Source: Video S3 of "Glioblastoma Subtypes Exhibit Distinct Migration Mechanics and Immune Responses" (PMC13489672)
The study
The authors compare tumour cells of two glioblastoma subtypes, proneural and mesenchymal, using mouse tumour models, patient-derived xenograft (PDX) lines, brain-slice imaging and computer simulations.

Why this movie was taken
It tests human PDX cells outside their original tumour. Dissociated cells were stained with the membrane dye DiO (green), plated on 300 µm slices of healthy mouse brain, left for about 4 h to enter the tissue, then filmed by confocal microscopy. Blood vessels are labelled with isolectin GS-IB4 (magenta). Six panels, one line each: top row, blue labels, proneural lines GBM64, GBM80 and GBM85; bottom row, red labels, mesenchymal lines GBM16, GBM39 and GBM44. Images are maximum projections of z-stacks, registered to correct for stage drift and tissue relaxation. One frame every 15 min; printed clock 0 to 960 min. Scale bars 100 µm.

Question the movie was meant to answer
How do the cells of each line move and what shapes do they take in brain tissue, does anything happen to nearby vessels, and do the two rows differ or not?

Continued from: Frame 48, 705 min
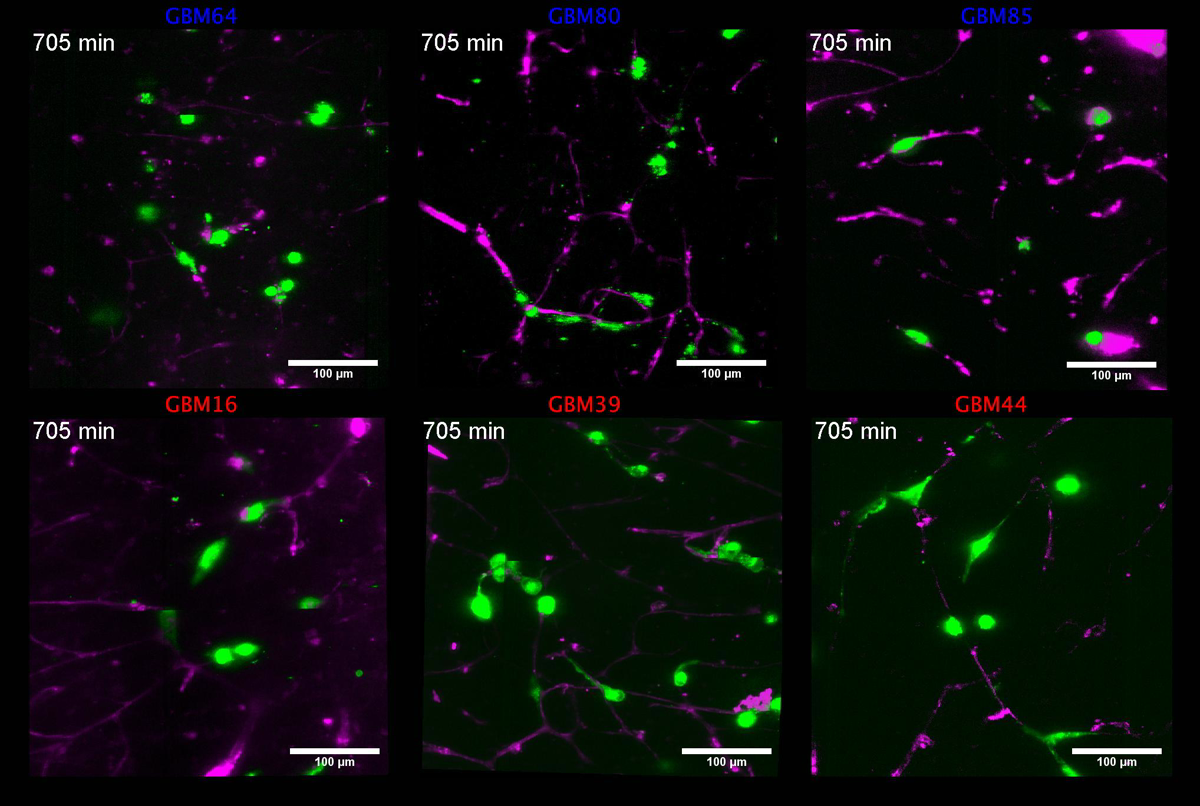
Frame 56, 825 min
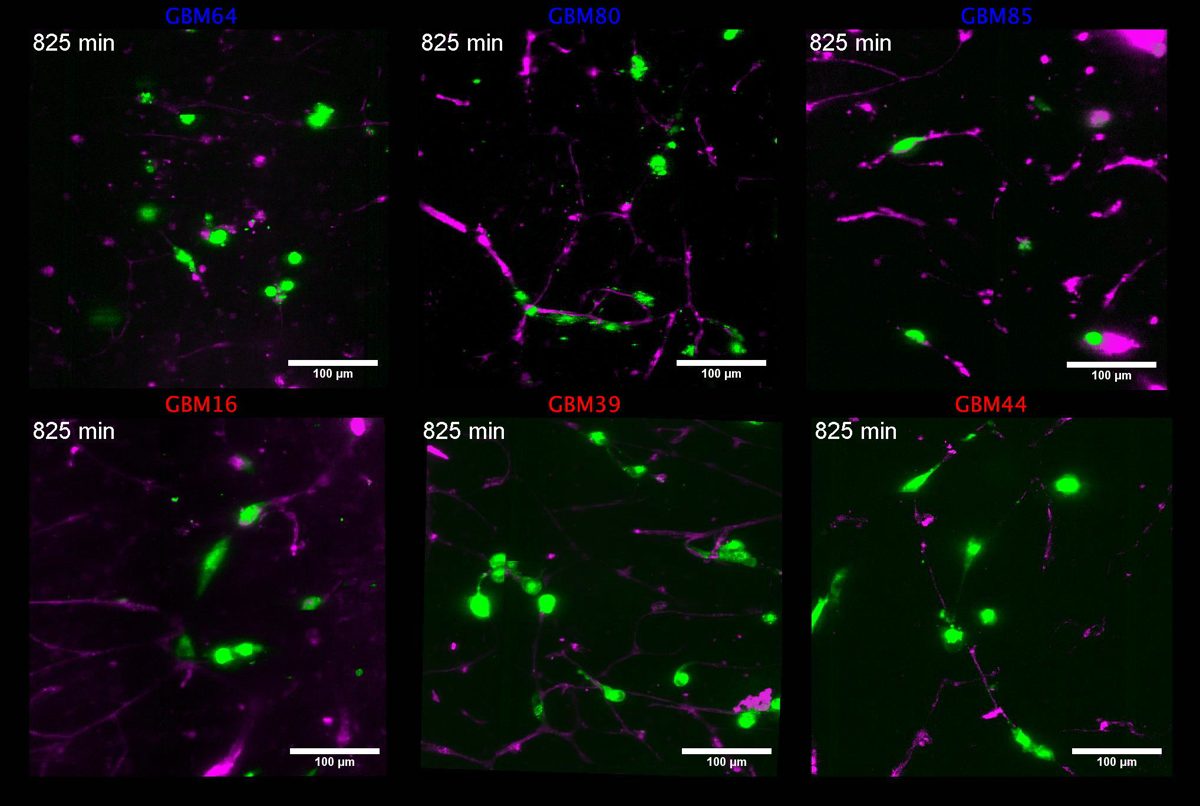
The mesenchymal cells are switching tracks, and one GBM16 cell may be tugging the vessel it crawls on. This cell travels about 35 µm down the connecting vessel and contracts into a small wedge at the next junction; by 825 min the vessel bends beside it and the junction's side spur begins to shorten. Adhesion plus actomyosin tension would couple these movements, though its low DiO signal leaves room for depth changes.

In GBM44, the two lower cells retrace their route. One leaves the side branch at about 720 min, and both crawl roughly 45 µm back along the capillary they had descended, meeting by 825 near the isolectin-bright knot. The dim cell leaves the junction by 750 and retreats along its long process, uncovering vessel it had hidden, while a brighter cell enters from outside the field beside it. The branched upper cell draws in its side arms and becomes a spindle along the other capillary branch. One rounded cell blebs and sheds DiO-labelled fragments toward its capillary, while the central spindle stalls and dims but extends a long process toward that pair.

One GBM39 cell pauses, rounded, at the field edge, but a dim one creeps about 25 µm down another capillary; GBM64 and GBM80 stay static. The rounded GBM85 cell loses over half its DiO as isolectin strengthens. Sinking alone should dim both, so death or engulfment is more likely.

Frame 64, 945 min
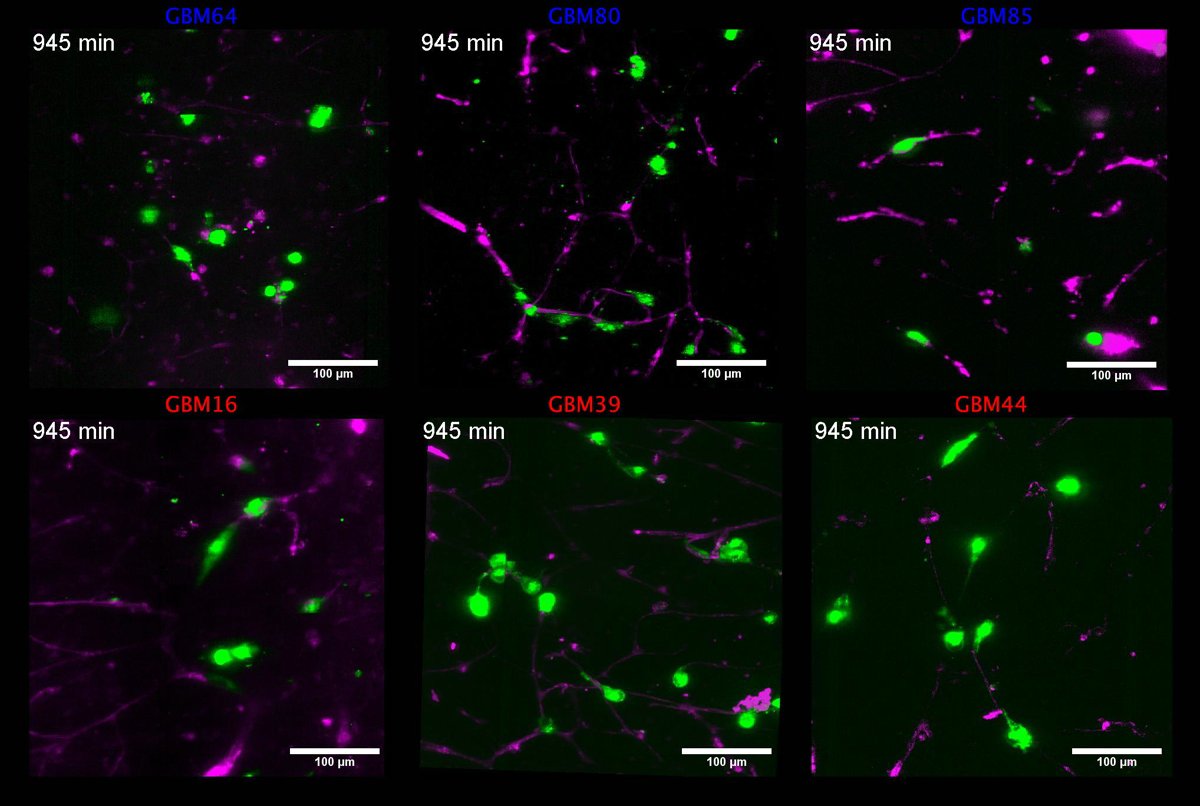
The mesenchymal cells are still swapping fronts and tracks as the movie nears its end. In GBM44, the bright upper spindle glides steadily about 55 µm back up the capillary it had descended, moving its body into the process ahead. A round cell near the capillary junction becomes teardrop-shaped from about 900 min and reaches the vessel by 945, as if renewed adhesion had polarised it. The two lower cells that met on their capillary pack into one star-shaped mass, so their spindle shapes were reversible.

In GBM16, the wedge-shaped cell passes the junction and moves out along the next vessel, running beneath the neighbouring pair. As it passes, the side spur swings and folds in the direction the cell is going, and the bend in the vessel behind it straightens once it has left. Pulling ahead and recoil behind, timed to one cell's passage, make this the clearest case for vessel dragging, although force itself is not measured. The spindle above moves about 15 µm toward the capillary cell. A dim GBM39 cell slides about 20 µm down its capillary.

The proneural lines barely move. In the rounded GBM85 cell, isolectin now fades as well as DiO, so drift out of depth probably adds to the earlier DiO loss and leaves microglial uptake less certain.

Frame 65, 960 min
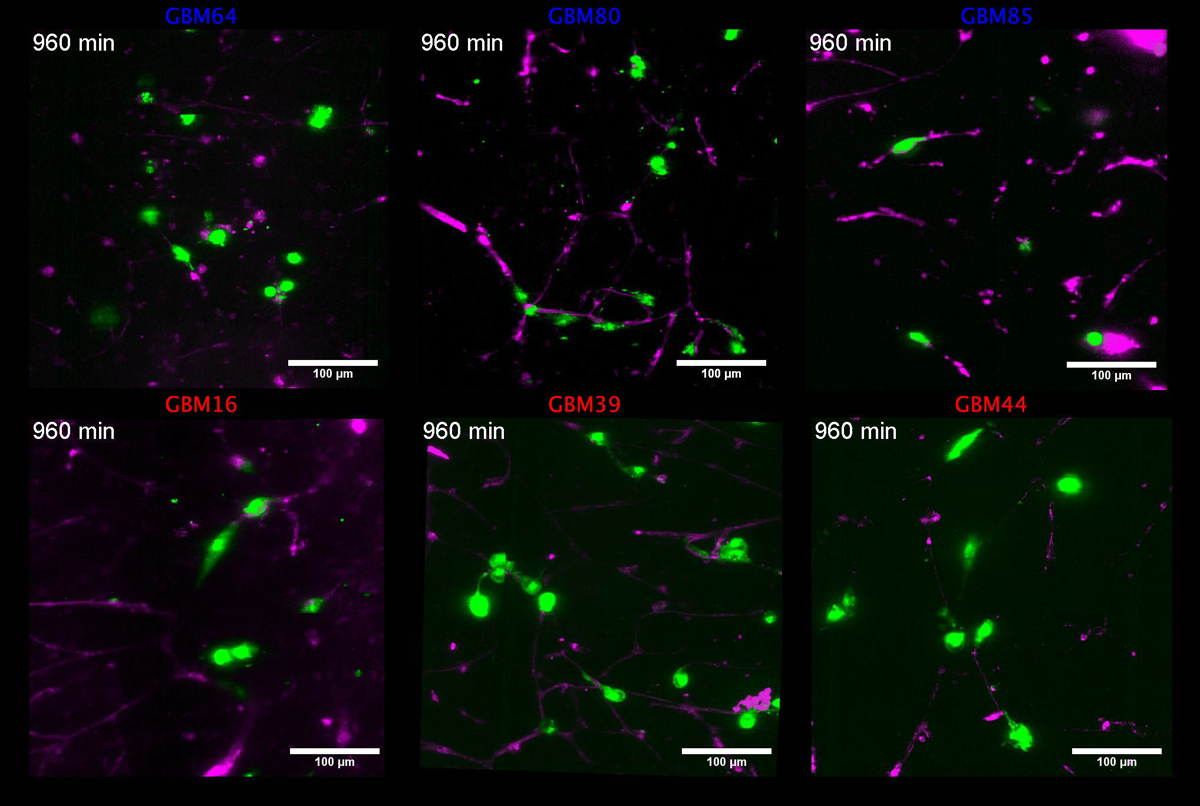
The mesenchymal GBM44 cells are still adjusting their grip as the movie ends. The teardrop-shaped cell that had just reached the vessel near the junction draws its tip back about 7 µm but keeps its elongated shape, so it remains polarised and the contact has not clearly failed. The central cell shifts about 10 µm, and its body elongates and dims, as if squeezing its bulk along a narrow path, though moving deeper would also dim it. A faint strand still runs from it toward the vessel hook near the round cell. The upper spindle advances about 8 µm. The dim GBM16 cell continues along the vessel beyond the pair. GBM39 and the proneural lines barely change.

Over 16 h, the mesenchymal fields held the most mobile cells: one GBM39 cell advanced about 170 µm and one GBM16 cell about 140 µm along capillaries, while GBM44 cells covered similar paths by going back and forth. GBM64 and GBM80 cells stayed within about 15 µm, although one GBM64 cell rounded up, and one GBM85 cell moved about 70 µm. Vessel following occurred in both rows. Vessel dragging is best supported in GBM16 and at the early GBM44 knot, but vessels also gathered onto GBM85 and GBM64 cells. With one field per line, this contrast is suggestive, and the forces behind it remain inferred.

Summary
In living-slice brain tissue, glioblastoma cells adhere, extend processes and move their bodies into them, probably by actin protrusion followed by actomyosin contraction. Capillaries serve as tracks in both rows. By 60–225 min, GBM44, GBM16 and GBM39 cells were reaching along or advancing beside capillaries, and vessels began to shift or shorten beside attached cells. From 225 to 345 min, GBM44 contacts broke and cells compacted; by 465 min several had repolarised. Between 465 and 705 min, GBM44 and GBM39 bodies made their largest moves, about 45–65 µm per two-hour interval. From 645 to 960 min a GBM16 cell turned a bend and followed the connecting vessel past the next junction, while GBM44 cells retraced earlier routes.

GBM80 stayed patchily spread along vessels. GBM64 cells hardly travelled, but one retracted from about 58 µm long to nearly round between 285 and 585 min. GBM85 cells mostly compacted, while one moved about 70 µm with an isolectin-rich rim. Force and adhesion are inferred throughout.

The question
Partly answered. The mesenchymal fields hold the most mobile cells: a GBM39 cell advanced about 170 µm and another over 110 µm, and a GBM16 cell about 140 µm. GBM44 cells alternate between spindle, branched and round shapes and reverse direction. Most proneural cells stay within about 15 µm and tend to stay spread or become compact. The rows overlap: both use vessels, and the GBM39 clump and GBM16 doublet hardly move. Vessels move with attached cells in GBM16 (135–225 and 825–945 min) and GBM44 (0–90 min), but they also gather onto GBM85 and GBM64 cells. Earlier work found vessel pulling in GBM80 and GBM85 as well as GBM39 and GBM44 (PMC11082118). Isolectin signal falls in every panel, including far from cells, so a vanishing vessel is weak evidence; displaced knots and folded spurs are stronger. One field per line and no cell-free control shown make the subtype contrast suggestive and the forces unmeasured.

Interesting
1. GBM44 cells shuttle. The central cell moves about 45 µm toward a vessel loop by 585 min and about 65 µm back by 705; the upper spindle runs down its capillary and returns by 960, and the lower pair retraces its route. They may be searching rather than dispersing. Fairly sure of the central and upper paths, since both cells can be followed in every frame; the reason is a guess. 3D tracking with a nuclear label, with and without myosin II inhibition, would test this.

2. Cells at vessel branch points may reel vessels in. Beside the round GBM85 cell, two vessel arms shorten (0–225 min) as a rim builds on it; a GBM64 cell and a GBM16 cell look similar. The GBM85 cell then loses DiO before isolectin, which could be death or engulfment, since vessel lectins can label activated microglia (shown for another lectin, PMC8584019). Moderate confidence in gathering, low in its cause. Cell-free fields, endothelial and microglial reporters and myosin inhibition could decide.

3. GBM64's rounding and GBM80's patchy DiO may mean that these cells settle poorly or lose viability, rather than being intrinsically slow. Low confidence, since DiO is also internalised by healthy cells. A death dye, a cytoplasmic reporter and a longer settling time would separate these explanations.

